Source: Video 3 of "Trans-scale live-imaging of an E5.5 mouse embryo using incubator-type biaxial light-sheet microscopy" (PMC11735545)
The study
The authors build a light-sheet microscope with its own incubator, test how imaging settings affect phototoxicity, and use it to follow whole living mouse embryos and their individual cells from about embryonic day (E) 5.5.

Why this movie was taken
It is part of the test of long-term imaging on the new microscope. The embryo is from the R26-H2B-EGFP line, in which EGFP-tagged histone H2B is expressed ubiquitously, so bright spots are nuclei or chromosomes. It is cultured in collagen gel at 37°C and 5% CO2 and lit by a 488-nm laser; it is not described as the high-power condition used for other movies. The two greyscale panels appear to be the two orthogonal camera views (vertical and horizontal) of the same embryo; which is which is not labelled. Each is a maximum intensity projection (49 horizontal and 45 vertical planes, 5 µm apart). Images were taken every 6 min for 15 h, starting at E5.5. No clock or scale bar is visible in the frames checked.

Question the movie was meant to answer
How do the size and shape of the embryo, and its nuclei, change during many hours of repeated imaging on this microscope?

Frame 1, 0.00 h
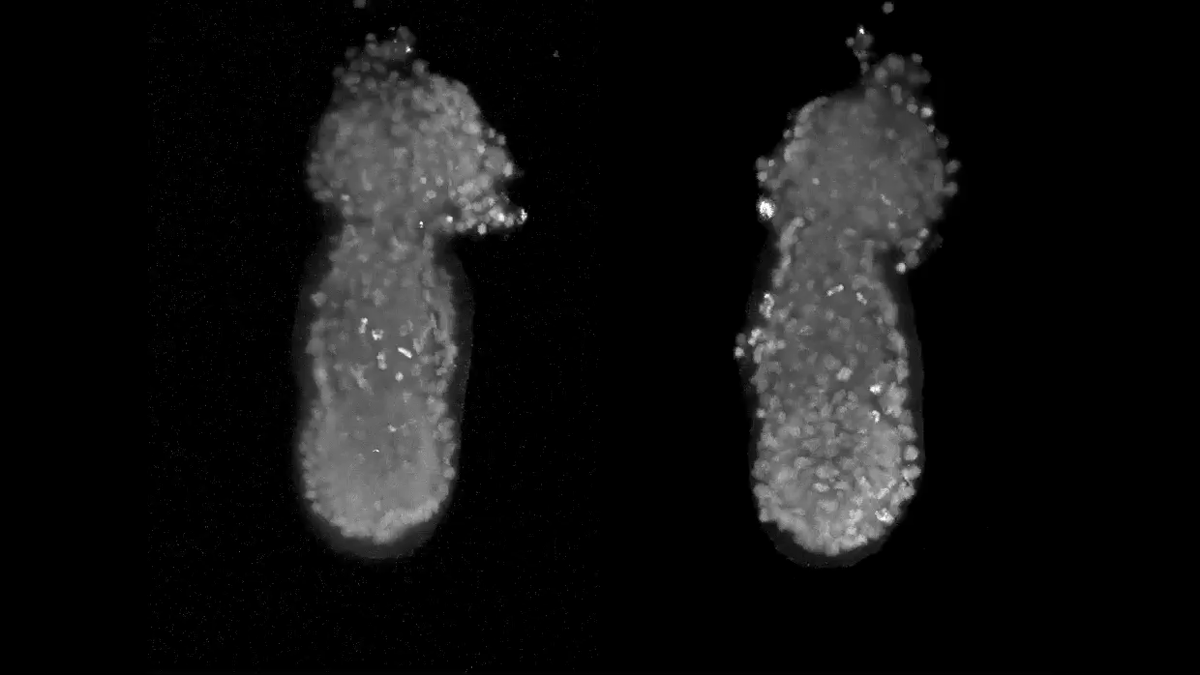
This is a mouse egg cylinder from shortly after implantation, dissected from the uterus and growing in gel. Its distal end should house the epiblast, the epithelium that will build the fetus; the extraembryonic ectoderm lies above it, and one layer of visceral endoderm wraps both, passing in nutrients and patterning signals. The bulbous proximal cap is probably the ectoplacental cone, a trophoblast tissue that normally invades the uterus; its ragged edge and loose cells probably reflect dissection.

The endoderm is thickest at the distal tip, where a faint, nucleus-free rim of probable endoderm cytoplasm is roughly two to four times as deep as over the epiblast's flanks. That fits the columnar distal visceral endoderm, which at this stage normally leaves the tip for the future anterior side (PMC4216468), although H2B-EGFP marks every nucleus and cannot identify these cells by itself.

The embryo starts out intact and proliferating, with nuclei packed most densely in the distal half. Short, bright bars midway along the cylinder look like metaphase plates, where condensed chromatin concentrates the histone label. Some bright clumps at the surface could instead be dying cells with shrunken chromatin; one frame cannot separate them.

The experiment asks whether the embryo keeps dividing, growing and reshaping through 15 h of repeated illumination. Phototoxic damage would be expected to appear as stalled growth, arrested mitoses or fragmenting nuclei.

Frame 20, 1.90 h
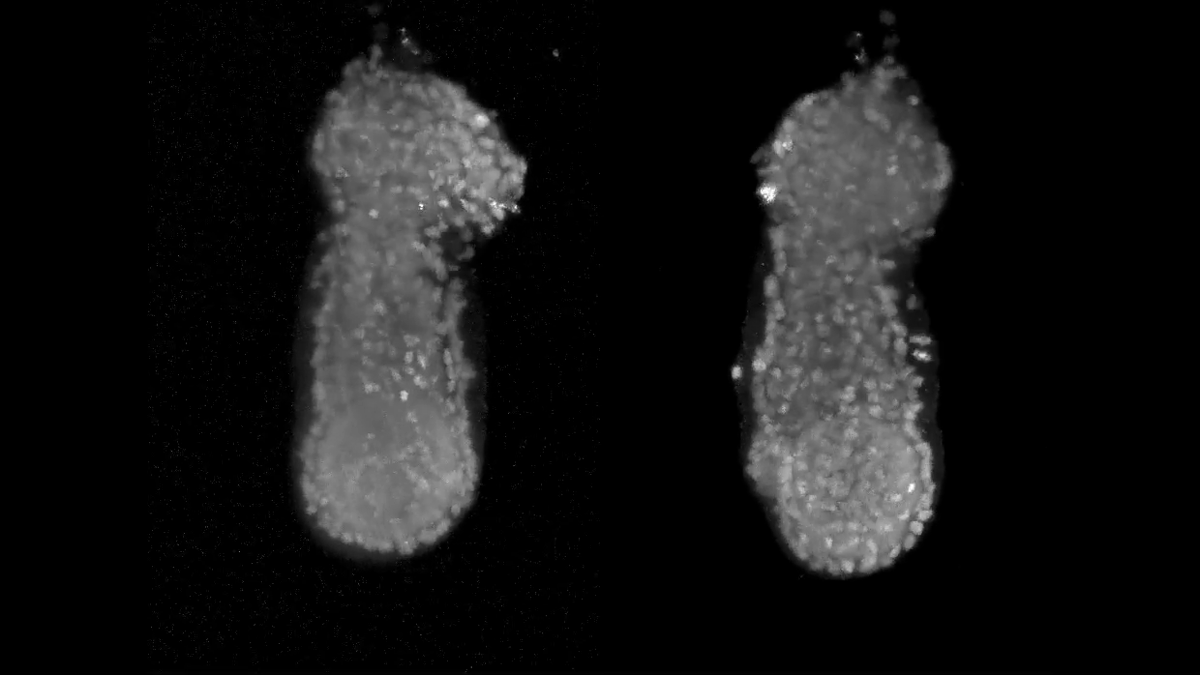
The distal visceral endoderm appears to be leaving the tip and moving up one flank, the first step in setting the anterior-posterior axis. The thick, nucleus-poor rim at the tip thins to about half by 1.90 h, while from about 1.0 h endoderm nuclei crowd into a bulge on that flank, over the epiblast. H2B-EGFP alone cannot name these cells, but the authors' cell tracks of this same embryo, which label them distal endoderm, show them travelling up this flank. It is therefore the prospective anterior side. On the opposite, posterior flank, condensed figures appear near the epiblast border at 0.60–0.90 h; in other embryos, endoderm division, most coordinated posteriorly, precedes faster migration (PMC6553843), a link not tested here.

The embryo also widens, by 7–8% at its broadest distal level in both orthogonal views, while its length barely changes. The epiblast stands out as a rounded, dense mass, probably through proliferation and epithelial packing.

Most early bars and clumps vanish within an hour while others appear, as expected of mitosis. On the posterior flank a condensed nucleus lies out in the endoderm rim at 1.50 h, and two parallel plates have separated by 1.80 h. A spot on the anterior flank and a spiky clump at the cone's lower edge persist instead, favouring dead or shed cells. The cone's ragged lobe draws in, probably as cells re-adhere after dissection.

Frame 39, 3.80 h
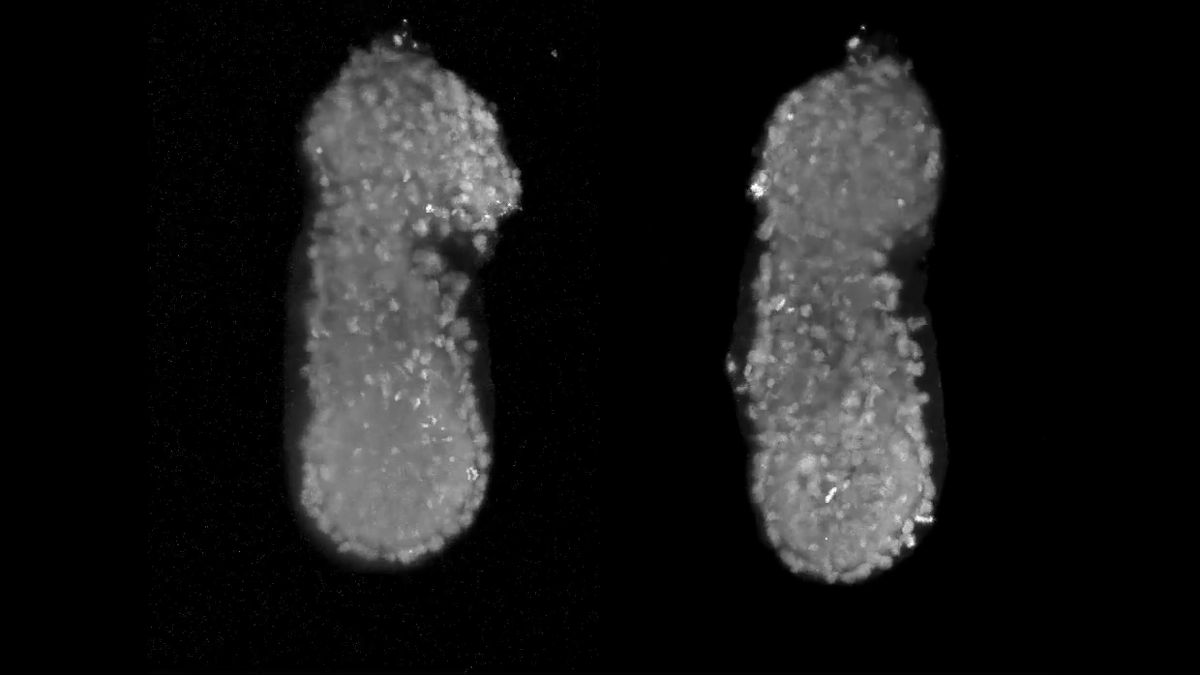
The distal endoderm nears the end of its climb. In the authors' tracks of this embryo its front reaches the level of the epiblast's proximal edge by about 3 h, and here the anterior-flank bulge flattens by about 2.8 h while the rim over the distal epiblast becomes evenly thin in that view. The bulge is thus best read as a crowd of migrating endoderm that spread out as it arrived, although slight rotation may contribute. In other embryos this migration halts at the junction with the extraembryonic ectoderm (PMC4216468).

The embryo keeps cycling and enlarging: its distal half widens by about 8% in one view and 3% in the other, and it lengthens by 2–4%. The constriction below the ectoplacental cone fills out as the cone settles into line with the cylinder.

On the posterior flank, the separated chromosome masses dim and rejoin the nuclear row by 2.30 h, half an hour after separating. This fits a visceral endoderm cell dividing near its outer, apical surface, with daughter nuclei returning basally. The rim stays thick beside the extraembryonic ectoderm and thin around the epiblast, matching the known cuboidal endoderm proximally and squamous endoderm distally (PMC4216468).

New bars at 3.40–3.80 h, over the epiblast and in the distal outer layer, are probably fresh mitoses. The anterior-flank spot and the cone clump still look like dead or shed cells, and fragmentation is not widespread.

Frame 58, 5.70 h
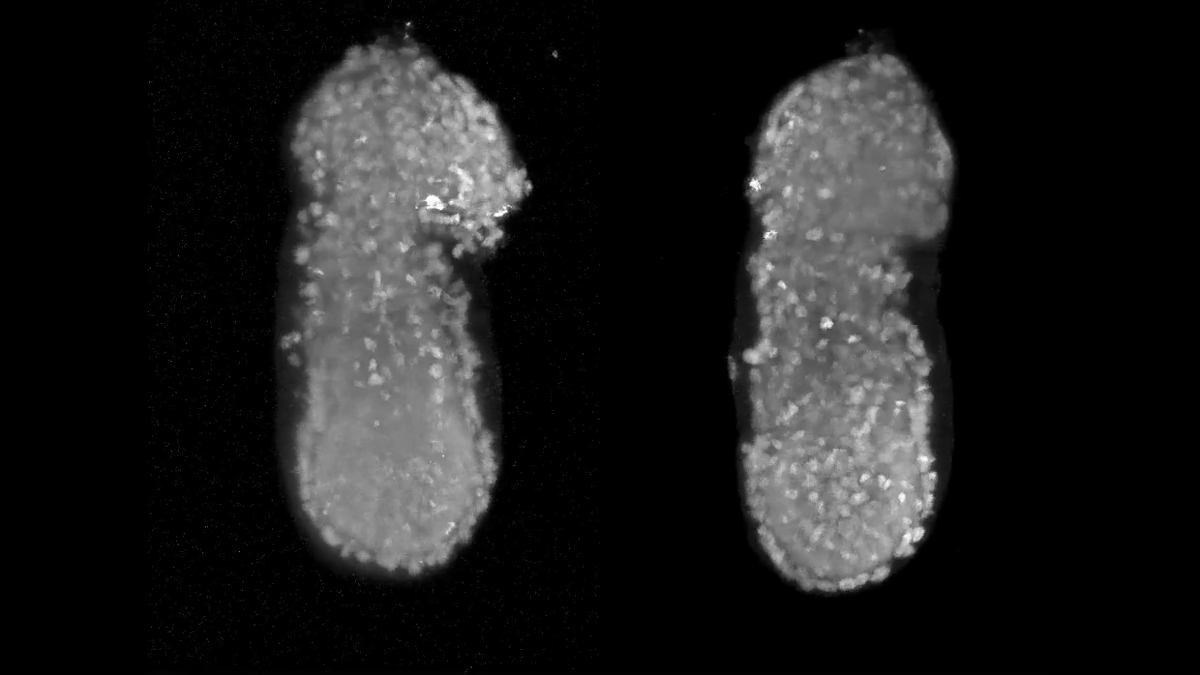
The embryo remains highly proliferative and widens by about 5–8% in both views while lengthening by only about 2%. Over the epiblast, bright plates at 5.10 h give way by 5.40 h to small compact nuclei, some in close pairs, which dim by 5.70 h. That fits daughter nuclei decondensing their chromatin, and argues against arrest. These nuclei also make the proximal edge of the epiblast region look sharper, though projection cannot say whether each lies in epiblast or visceral endoderm.

The distal endoderm has apparently stopped climbing: in the authors' tracks its front stays at the epiblast's proximal edge, while the rest of the group remains spread along the anterior side. Nothing in the histone signal marks this boundary directly.

The thick proximal visceral endoderm produces further bright figures near its outer surface around 4.10–4.40 h. On the posterior flank, nuclei are still displaced into the rim at 5.70 h, so return toward the base varies between cells.

Under the cone's overhang, a bright patch swells from about 4 h at the site of smaller specks visible since the first hour. Its fixed position and irregular outline favour dying trophoblast or debris over mitosis. The old anterior-flank spot has dimmed to an oval nucleus, so it may instead be an attached surface cell.

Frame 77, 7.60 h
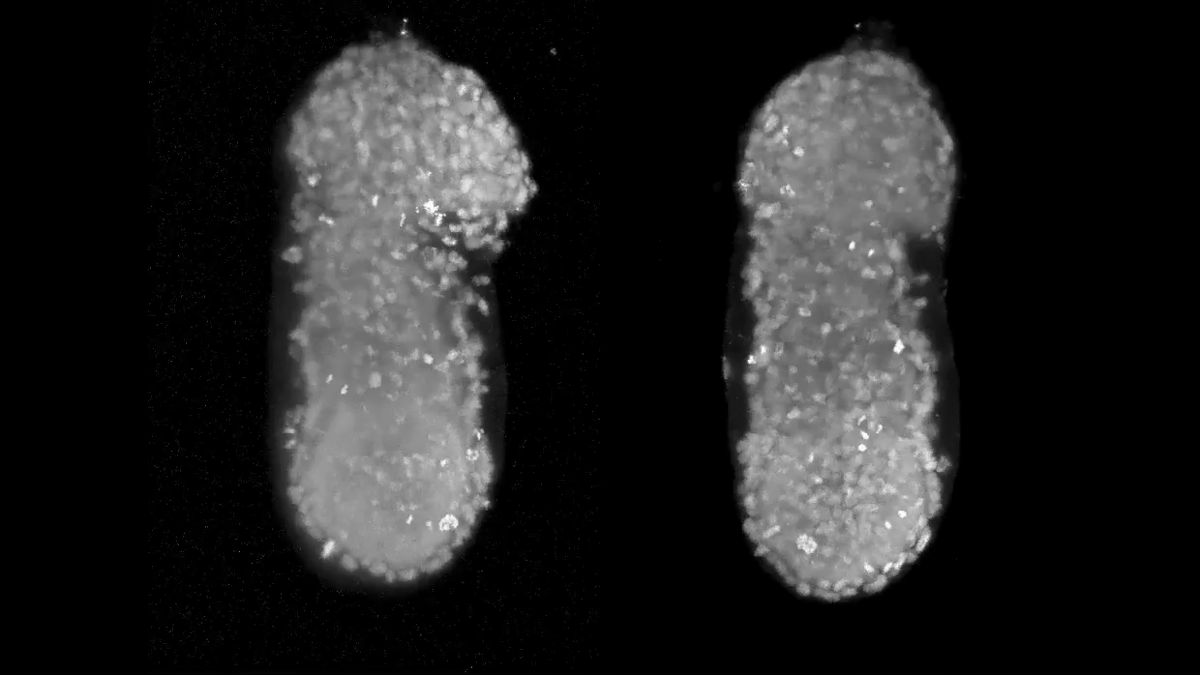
The visceral endoderm beside the extraembryonic ectoderm goes through a burst of division. Beneath the cone's overhang, condensed figures appear toward the endoderm's outer, apical side at 6.00–7.00 h. By 7.30 h, dimmer oval nuclei occupy the same zone, some still outlying at 7.60 h. This supports mitotic exit with delayed return toward the base, although similar timing in several cells does not prove synchrony.

Girth increases by about 5% in both views. The two views disagree on whether the nucleus-poor rim or the tissue inside it contributes more, so thicker endoderm is not shown to be the cause; growth of the inner tissues or lumen could equally push the wall outward. Length gains only 2–3%.

The epiblast region also keeps dividing, with bright plates across it around 7.00 h and a large rosette near the tip at 7.60 h. The rosette is probably condensed mitotic chromatin seen face-on, though a dying cell is possible.

The patch under the cone shrinks to about half its brightest extent by 7.60 h and breaks into smaller pieces. It probably represents localized cell death being partly cleared; widespread fragmentation is still absent.

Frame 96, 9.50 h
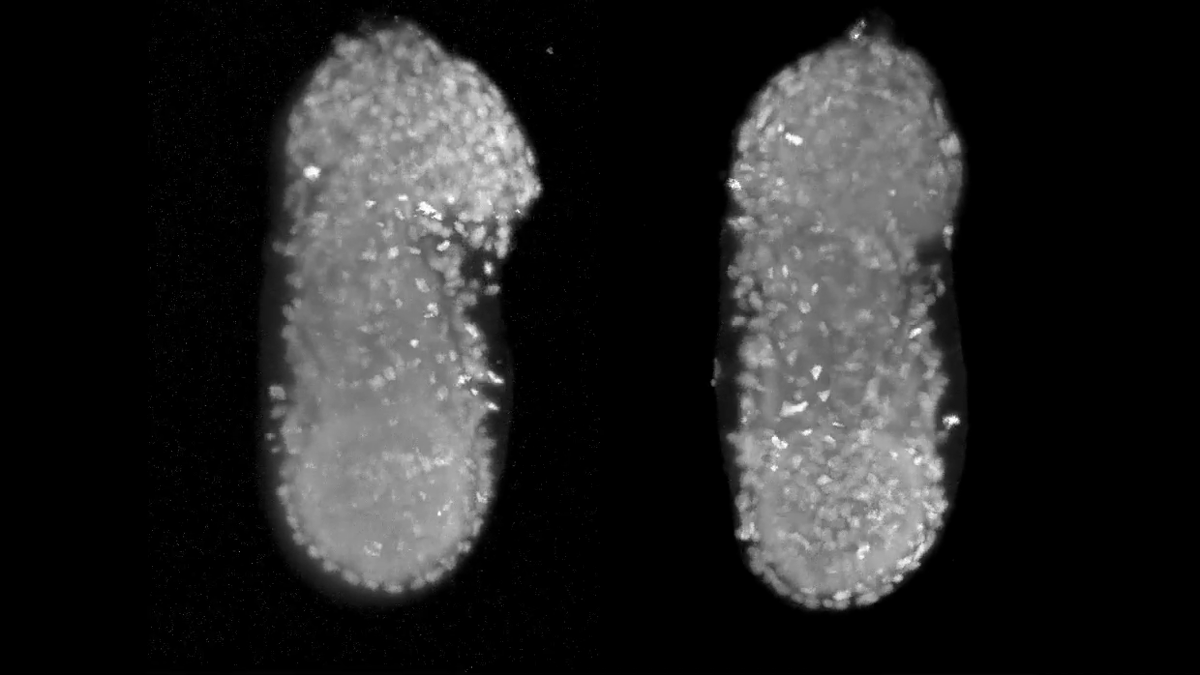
The embryo is now growing in length as well as girth, by about 5% in length and 6–9% in width in the two views. Since the orthogonal views agree, tilt alone is an unlikely cause, and proliferation is now accompanied by clearer whole-embryo growth. The proximal end of the ectoplacental cone also draws out into a blunter point by 8.60 h, probably as trophoblast cells rearrange or spread.

The rosette near the tip was mitotic, not dying: paired bright masses occupy its place by 7.70 h, move apart, and dim by 8.40 h, as expected for chromosome separation and then decondensation.

In the visceral endoderm on the posterior flank near the epiblast border, a rounded, uncondensed nucleus lies far out in the rim at 8.80–8.90 h. Bright condensed chromatin occupies that spot by 9.00 h and forms a plate across the rim at 9.20–9.50 h. If this is one cell, its nucleus moved apically before condensing, like interkinetic nuclear migration in other epithelia. More condensed figures appear around the border by 9.50 h.

Under the cone, the bright patch persists at the same place and brightens again after 8 h, so its material is not simply being cleared.

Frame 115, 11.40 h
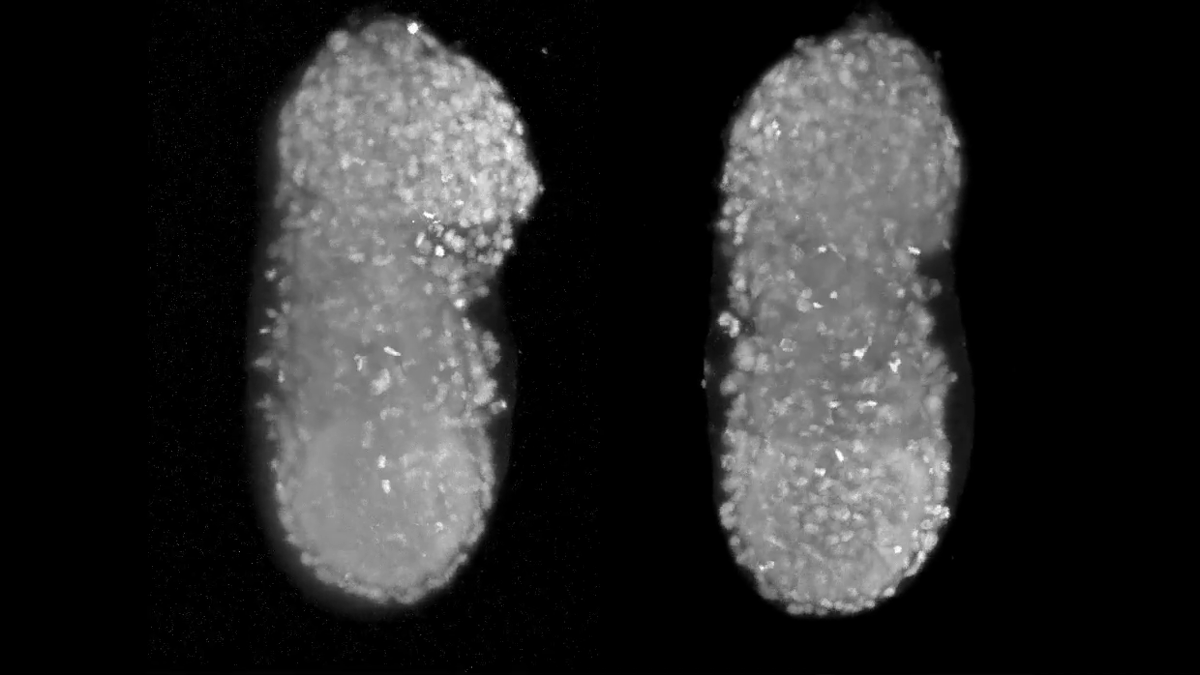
The embryo keeps widening while its cells move through mitosis without obvious arrest. The outer boundary gains about 6–7% in girth in both views but only 2–3% in length, so growth is again mainly radial.

The visceral endoderm shows that metaphase plates can turn before dividing. On the posterior flank near the epiblast border, the plate seen edge-on at 9.50 h becomes a bright rosette at 9.60–9.90 h, probably the same plate seen face-on, and leaves the outer rim by 10.00 h. Its daughters are not resolved, so mitotic exit is inferred. On the anterior flank, beside the extraembryonic ectoderm, chromatin condenses in the rim at 10.70 h and stands across it as a bar until 11.30 h, then appears as a similar lobed ring at 11.40 h. This cell is therefore probably still in metaphase, with its plate rotated, not yet divided. Both views place the plate upright across the layer, so the spindle probably swings within the epithelial plane, which would keep both daughters in the layer.

More plate-like figures appear just proximal to the epiblast border, though projection hides their tissue. The bright patch under the cone remains, smaller, and a compact bright nucleus lies just below it from 10.80 to 11.40 h, so limited death may continue.

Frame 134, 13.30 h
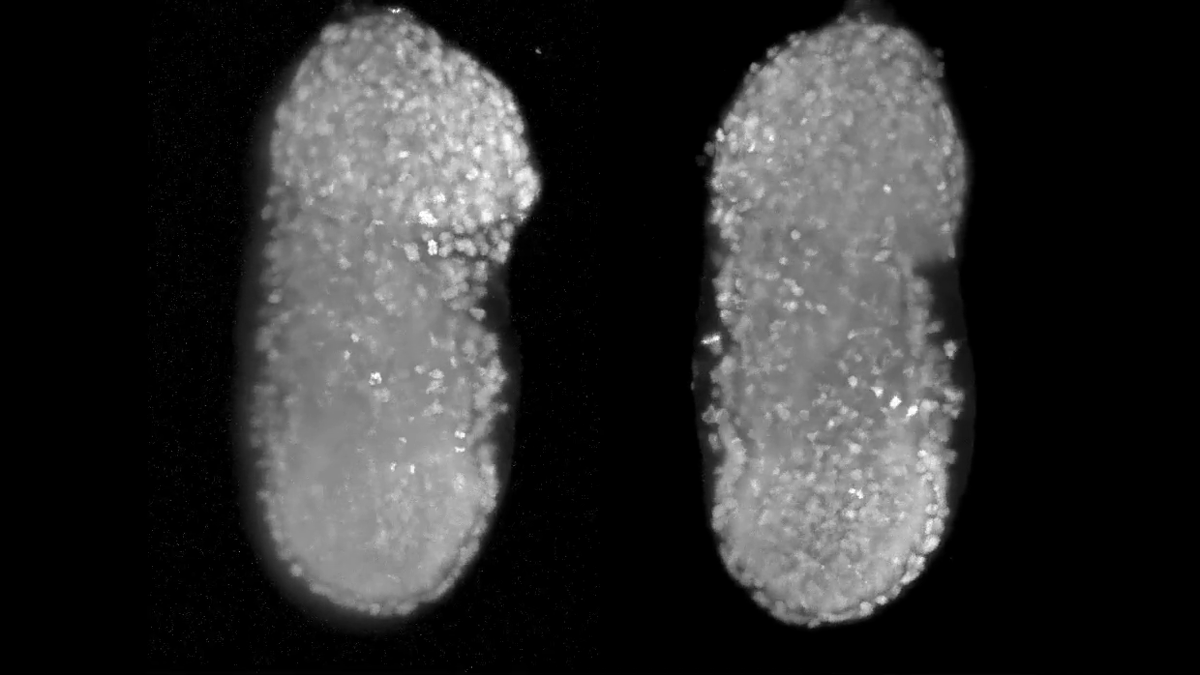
The embryo is still dividing and widening after 13 h of imaging: its outer boundary gains about 5% in girth and 4% in length in both views. The endoderm cell on the anterior flank whose plate had turned face-on completes division: its chromosomes separate along the embryo's axis at 11.60 h and the daughters are back in the nuclear row by 11.80 h. A neighbour follows, with a rounded nucleus in the rim at 11.80 h, condensed chromatin at 11.90–12.00 h, two masses at 12.10 h and daughters near the row by 12.30 h. Metaphase is thus variable in length, but daughter nuclei return quickly.

Mitoses now cluster on the posterior flank near the epiblast border. Several visceral endoderm cells there hold condensed chromatin in the rim at 12.40–12.70 h, then show dimmer, lobed nuclei by 13.00 h, so they are probably exiting mitosis. Nearby, a single bright plate at 12.40 h becomes two parallel plates at 12.70 h, which separate further by 13.00 h, as expected for anaphase, though projection hides its tissue. On the anterior flank a new plate lies across the rim at 13.30 h.

The spiky clump on the cone's flank varies in brightness but remains in place throughout, dimmest around 13.30 h. So long a stay is not mitosis; it is probably dead-cell debris. Bright material under the cone also remains, without widespread fragmentation.

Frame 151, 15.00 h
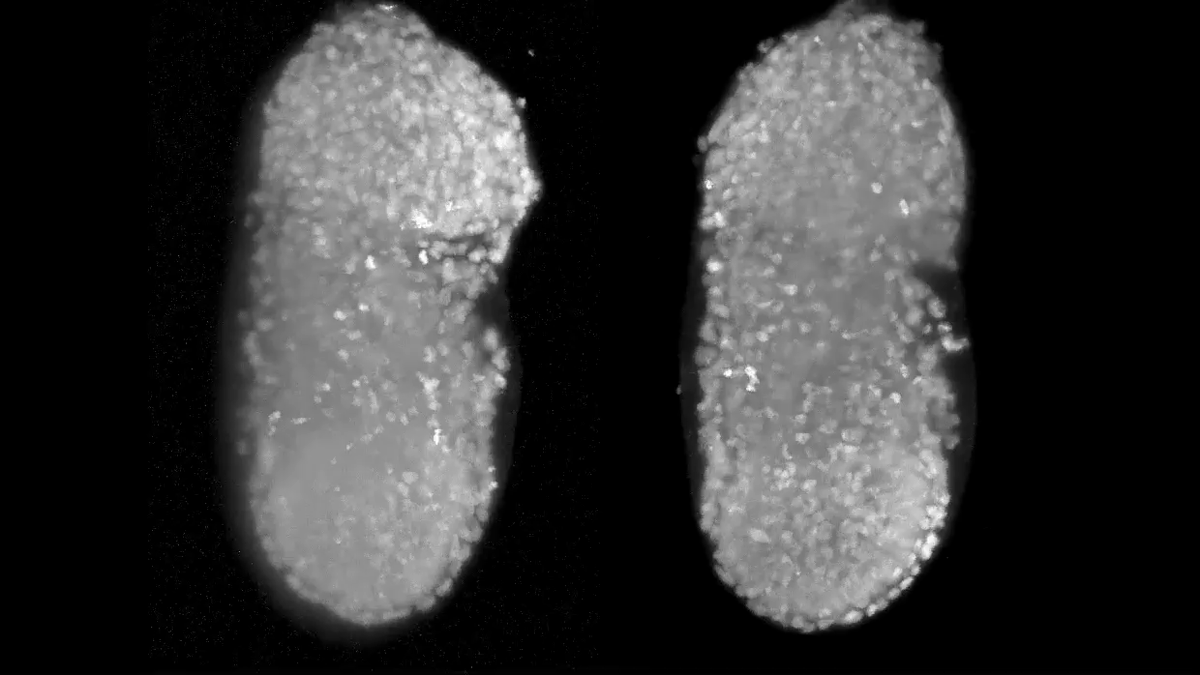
The embryo is still dividing and widening after 15 h, with no sign of mitotic arrest. Its outer boundary gains about 5–6% in girth in both views and its length about 2–3%, the latter a minimum because the cone's tip now reaches the edge of the field.

Visceral endoderm beside the extraembryonic ectoderm now shows the whole apical mitotic cycle. On the posterior flank a still uncondensed nucleus stretches out across the rim at 13.40–13.70 h, condenses by 13.80 h, forms a plate, and by 14.00 h has split into two compact chromatin masses stacked along the embryo's axis; both are back near the nuclear row by 14.40 h. On the anterior flank, the plate of 13.30 h has split into a similar stacked pair by 13.40 h, and another plate at 14.40 h splits at 14.60–14.70 h, its daughters dimming by 15.00 h. The nucleus therefore moves outward before condensing, the spindle lies in the epithelial plane, and both daughters probably stay in the epithelium.

New condensed figures at 15.00 h show continued mitotic entry. Beneath the cone, the cells rearrange along a deeper crease, and the bright patch persists, probably limited death or debris. The embryo tolerates this imaging without gross failure, although subtle phototoxicity cannot be excluded without an unilluminated control.

